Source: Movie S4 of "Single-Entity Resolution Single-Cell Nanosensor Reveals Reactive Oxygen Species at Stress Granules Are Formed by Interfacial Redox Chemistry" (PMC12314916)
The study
The authors build an electrochemical nanosensor that can be inserted into a living cell and use it, with fluorescence microscopy, to study the redox chemistry of stress granules (membraneless protein and RNA assemblies in the cytoplasm).

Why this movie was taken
Electrochemical recordings were made in stressed cells kept in isotonic (330 mOsm/kg) or hypertonic (730 mOsm/kg) solution, and the stress granules were also imaged under these conditions. Live human U2OS cells already stressed with arsenite are filmed by fluorescence microscopy for a stated 30 min. Judging by order, this is probably the hypertonic movie, but the text does not assign the two solutions to Movies S3 and S4 explicitly. There is a single panel. Green is presumably a fluorescent stress granule marker; the supplied text does not name it. A clock in minutes is printed at top left; both the first and last usable frames read 1 min, so the sequence may repeat. Scale bar 10 µm.

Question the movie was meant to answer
How do the number and size of stress granules in stressed cells behave over time in the solution used?

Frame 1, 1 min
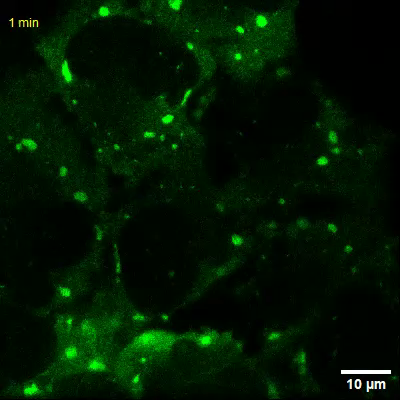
These U2OS cells are already in a full stress response, with translation presumably largely shut down and cytoplasmic mRNA and protein condensed into stress granules. From other work, arsenite imposes oxidative stress and activates the kinase HRI, which phosphorylates eIF2α. Initiation stalls, ribosomes run off, and the exposed mRNA binds proteins such as G3BP1, building a network that separates from the cytosol while still exchanging molecules with it.

The marker, unnamed but presumably a granule protein, is concentrated in dozens of compact bodies, from below 1 µm to about 2.5 µm across, scattered through several cells; the brightest saturate, so small changes inside them would be hidden. Dimmer signal between them is probably the uncondensed pool, and its variation among cells may reflect expression level or cell thickness. The large, smooth-edged dark ovals are most likely nuclei that exclude the marker. Several granules beside them are elongated, from about 4 to nearly 6 µm long, as if confined in thin perinuclear cytoplasm or merging with neighbours; one frame cannot separate these.

The experiment asks whether granule number and size hold steady or change in this solution. If it is hypertonic, water loss should crowd the cytoplasm and favour condensation, but this frame has no isotonic reference to show shrinkage. Fusion would give fewer, larger granules; dissolution would return marker to the cytosol.

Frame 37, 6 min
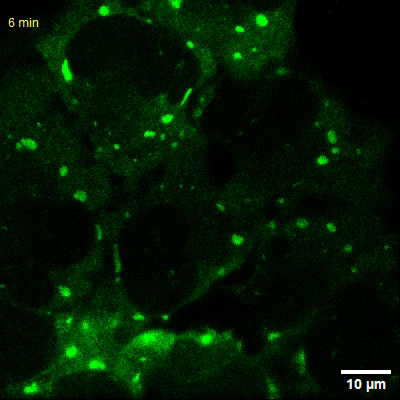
The stress granules are holding steady: over these 5 min the larger ones keep their number, size and place in every cell, so marker entering and leaving them is probably in near balance. Persistent arsenite stress would keep supplying untranslated mRNA to hold the network together.

Closely paired granules stay separate instead of fusing, and the long granules squeezed beside nuclei stay elongated. That weakens the earlier idea of merging and favours confinement, or a material too viscous or gel-like to round up on this timescale. The granules barely travel, probably because they are too large to diffuse far through a crowded, cytoskeleton-filled cytoplasm.

A few small puncta fade while other granules become clearer, with no consistent direction, so slight focal drift explains this better than dissolution or growth. Nuclear outlines change little, but the narrow dark gap between the two neighbouring cells at the upper left, continuous at first, is now interrupted, so cell margins there are already moving or changing height. Osmotic shrinkage and the condensation it causes can occur within about 10 s in other mammalian cells (PMC7948973), so if the solution is hypertonic, most shrinkage probably preceded filming.

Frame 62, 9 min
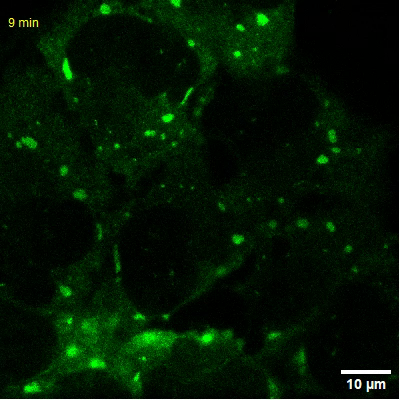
The stress granules remain in their steady state: across these 3 min the larger ones neither fuse, split nor dissolve, and the marker between them shows no sustained rise that would signal release into the cytosol. Arsenite probably still blocks initiation, so the pool of untranslated mRNA holding the network together is not shrinking noticeably. In the last minute granules, cytosol and nuclei all dim together by about a tenth, a change in image brightness that says nothing about where the marker sits.

Three granules near the edge of one cell, only a few micrometres apart, keep their spacing, so encounters between granules must be rare here. With little coalescence, granules could enlarge mainly by recruiting material from the cytosol, and no consistent growth is visible. The rod-like granules beside the nuclei also stay elongated, though this cannot separate confinement from stiffness.

One granule in a bright, probably thicker cell blurs into its surroundings while faint puncta elsewhere sharpen. Because this is not shared by its neighbours, a small change in depth is likelier than dissolution; its return would confirm that.

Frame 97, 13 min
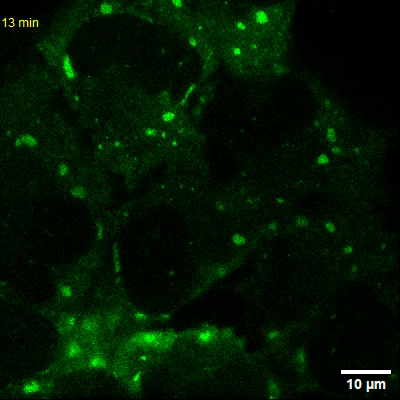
The stress granules stay assembled through these 4 min, but they do not stay quite the same: many lose roughly 15% of their brightness relative to the cytosol beside them, while their edges stay about as sharp. The drop is partly abrupt, in the last minute, with a tiny shift of the field, so a change in depth could contribute. Slight loosening or loss of marker is also possible. The steady cytosol does not exclude release, because granules hold only about a fifth of the cytoplasmic signal in this plane, and losing a small share of that would brighten the cytosol by only a few percent.

The three neighbours at one cell's edge keep their sizes and spacing. The thin rod between the upper nucleus and the neighbouring cell lengthens from about 4.4 to 5 µm, so it may be a deformable granule being drawn out as the cells move, or one tilting into the plane.

One large granule and its small companion in another cell now look almost joined, but two lobes remain. Rounding into one body would be needed to show fusion, and its absence fits slow-relaxing material or tethering. The granule that blurred earlier in the bright cell has not clearly sharpened again, so its fate remains unresolved.

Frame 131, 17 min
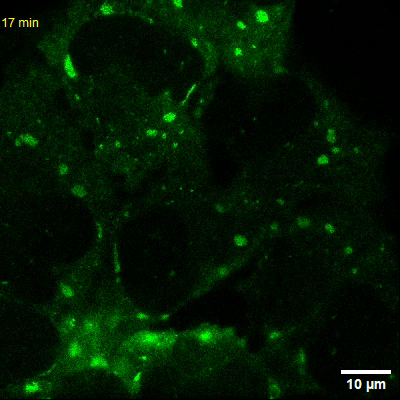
The stress granules remain assembled without coarsening: over these 4 min, small granules persist within a few micrometres of large ones, and neither class visibly shrinks or grows at the other's expense. In a simple liquid mixture, large droplets would slowly gain material from small ones. Here that exchange is probably too slow to see, perhaps because entangled mRNA or proteins at the granule surface limit it.

The large granule and its small companion that seemed to be joining still have distinct lobes, so contact without fusion, or separation in depth, is now the better reading. The perinuclear rods also stay elongated, as expected if the narrow cytoplasm confines them or their material relaxes slowly.

The granules that dimmed against their cytosol do not consistently recover, so that change is not a brief loss of focus. The cells meanwhile keep changing shape: the dark gap above the central nucleus and the one between the right-hand cells shrink by roughly a quarter. Cell margins may be spreading or swelling over these gaps, or the plane may be moving toward broader parts of the cells; one plane cannot tell volume change from spreading.

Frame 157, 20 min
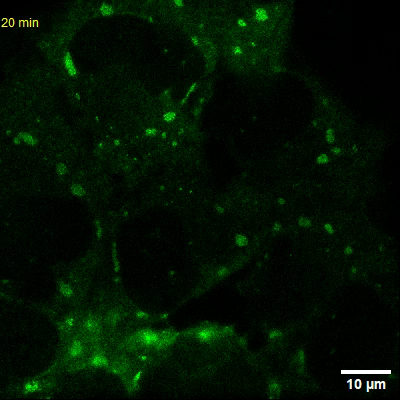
The stress granules neither dissolve nor coarsen over these 3 min: the larger ones keep their number, approximate size and neighbours. Granules and cytosol both become dimmer, but they do so in two sudden steps, by nearly a tenth and then by about a fifth, and nuclei and cell-free background fall with them. Neither dissolution, gradual bleaching nor focal drift would dim every compartment together within a minute, so this is almost certainly a change in image brightness. The ratio of granule to cytosol hardly changes, so the balance between condensed and free marker has not visibly shifted.

The dark gap between the right-hand cells has nearly filled, and two granules beside it draw slightly closer, from about 5.4 to 5 µm. Moving cytoplasm or a spreading cell margin is probably carrying them.

The long rod beside one nucleus has a small granule in line with its end, about 1–2 µm away, and the gap stays open. The rod therefore shows no sign of breaking into beads or absorbing this neighbour, as a fluid thread might. Confinement against the nucleus, slow-relaxing material, or both could preserve it. The paired granules in the neighbouring cell also remain lobed, giving no sign of completed fusion.

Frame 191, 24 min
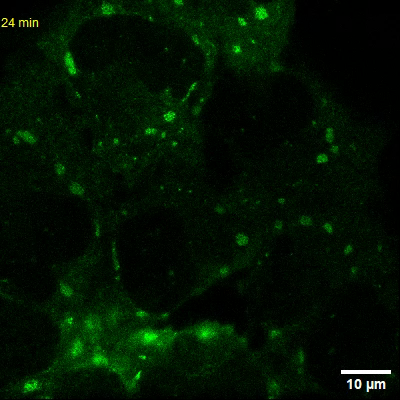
The stress granules hold their steady state for another 4 min: the larger ones keep their number, approximate size and neighbours, with no completed fusion, splitting or dissolution. Free marker in the cytosol shows no sustained rise or fall either, and granules do not clearly dim further against it. The earlier sudden fall in brightness neither reverses nor continues, as expected of a lasting change in image brightness.

Between the right-hand cells the dark gap is now filled, and the two granules beside it close from about 5 to 4.6 µm, still without touching.

The long perinuclear rod and the small granule off its end remain separate, and the paired granules in the neighbouring cell stay lobed. If these assemblies are liquid, they must relax slowly or be held in place. Steady size and shape do not mean static contents, because molecules could still exchange without changing either; photobleaching recovery would test that.

A few faint puncta persist within the dark nuclear outlines. Similar puncta lie in the nuclei of the study's companion cells before any cytoplasmic granule has formed, so these are probably marker foci in or against the nucleus rather than stress granules, although small granules just above or below it cannot be excluded.

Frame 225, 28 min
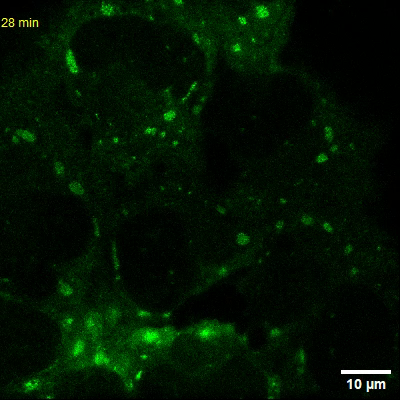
The stress granules are still at steady state. In these 4 min the larger ones keep their number, approximate size and neighbours, and the cytosol neither gains nor loses marker in a sustained way. Granules creep by only a small fraction of a micrometre, at different rates in different cells and without reversing, which looks like slow cell movement carrying them rather than directed transport along the cytoskeleton.

The perinuclear rod still keeps its gap from the small granule off its end. In the bright cell, one diffuse granule regains a clearer outline, which favours a change in depth over dissolution, though I cannot be sure it is the one that blurred earlier.

Over nearly half an hour, then, these cells show neither clear coarsening nor recovery, probably because stalled initiation keeps mRNA available for the granule network. The granules have changed modestly: many unsaturated ones cover roughly 10–15% more area than at the start and stand out about 15–20% less from their cytosol. Redox changes recorded over a similar period in this solution would therefore be hard to attribute to large changes in granule number or size, although packing and chemistry could still change.

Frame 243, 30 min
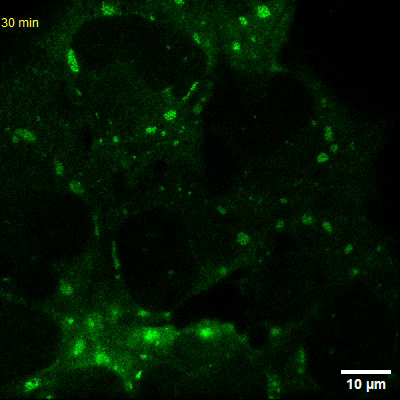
The stress granules end the recording as they have behaved throughout: over these last 2 min the larger ones keep their number, approximate size and neighbours, and the cytosol shows no sustained gain or loss of marker. The rod beside the nucleus still stops short of the small granule off its end, the paired granules remain lobed, and the three at one cell's edge stay separate. A thin rod in the upper cell looks beaded and then more continuous, but this is within frame-to-frame noise and does not show remodelling.

Persistent shape fits confinement or slow-relaxing material, and this movie cannot choose between them. If this is the hypertonic solution, any osmotic crowding did not visibly drive further condensation during filming, though earlier effects would be missed. One optical plane also cannot give total granule number or volume. Whether the molecules inside still exchange, or their redox chemistry changes, remains open.

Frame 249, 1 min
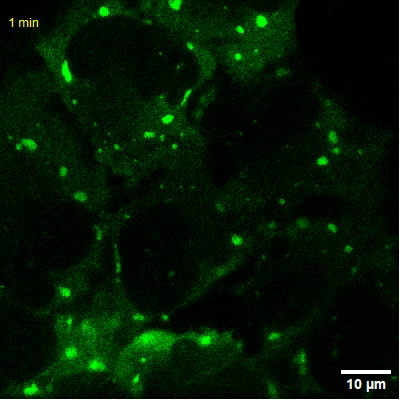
The stress granules did not suddenly recover: the clock has returned to 1 min, so the recording has almost certainly restarted. The useful comparison runs from this frame to 30 min, and most larger granules can be matched across it. The perinuclear rod still ends short of its small neighbour, the paired granules keep two lobes and the trio stays separate, so the granule network outlasts half an hour without clear coarsening.

The start-to-end comparison does reveal slow change. Many granules are compact and bright at 1 min but broader and dimmer at 30 min, with edges that mostly stay about as sharp. Much of the dimming is shared with the cytosol, but these granules also lose contrast against it. Slight loosening, flattening or modest loss of marker would fit; simple defocus should have softened their edges. The unchanged cytosol cannot exclude release, because the granules hold only about a fifth of the cytoplasmic signal.

Granules and nuclear edges also shift by about 1–2 µm, by different amounts and directions among cells. The dark gap between the right-hand cells, about 35 µm² here, is gone by 30 min, and the one above the central nucleus shrinks from about 28 to 8 µm², while others enlarge. The cells probably creep or slowly change shape, carrying their granules with them.

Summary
Arsenite, from other work, blocks translation initiation through HRI and eIF2α, and the freed mRNA condenses with RNA-binding proteins into stress granules that exchange molecules with the cytosol. In a companion film the marker starts diffuse in the cytoplasm and gathers into granules. These U2OS cells already hold dozens of granules at 1 min, and most larger ones can be followed to 30 min; the clock then returns to 1 min because the recording repeats. I saw no completed fusion, splitting or clear dissolution. The paired granules keep two lobes, and the rod beside one nucleus stops short of its small neighbour throughout. Persistent shapes fit confinement, tethering or slow-relaxing material.

Much of the dimming comes in sudden steps, near 9, 18 and 20 min, shared by granules, cytosol, nuclei and cell-free background, so it is a change in image brightness. Beyond that, many granules slowly become about 10–15% larger in area and 15–20% less contrasted with their cytosol, mostly without softer edges. Meanwhile some dark gaps between cells fill while others widen, and granules move by about 1–2 µm, probably carried by slowly moving or reshaping cells. Near-balanced exchange with the cytosol could explain the lasting granules, but exchange itself was not measured.

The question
Partly answered. In this solution the number of larger granules stays near 60 over 30 min, and I saw no coarsening or recovery. Matched granules at 1, 9, 20 and 28 min show this: the pair, the trio at one cell's edge and the perinuclear rods. Size changes little: among 25 unsaturated granules the median area rises about 10–15%. In the companion film of other already stressed cells, granule area instead falls by about 8% and similar brightness steps occur, so the rise is not shared by both films. Whether it is swelling, flattening or a slow change of plane is open, and small puncta cannot be counted reliably. The solutions of the two films are not assigned, so neither result can be called an osmotic effect.

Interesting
1. The thin rod between the upper nucleus and the neighbouring cell lengthens from about 3.9 to 5 µm in the first 13 min and then stops. Moving cells may stretch a deformable granule, or the rod may tilt into the plane. The lengthening is fairly certain, its cause is not; z-stacks with membrane and nuclear markers would test it.

2. Two granules in the right-hand cells draw gradually from about 6 to 4.5 µm apart while the dark gap beside them fills by about 22 min. A spreading or swelling cell margin, or local cytoplasmic flow, could do both. The approach is fairly certain; imaging a membrane dye with actin and microtubules, then depolymerizing each, would separate passive carriage from active transport.

3. Several granules broaden as they lose contrast, for example the isolated one beside the central nucleus, whose radius grows by about a fifth while its edge stays sharp. For this granule, spreading of roughly the same marker over a larger area fits better than defocus, but others also lose total signal. Moderate confidence in the broadening, low in its cause; focus-locked volumes would measure total marker per granule, and photobleaching recovery would test internal mobility.

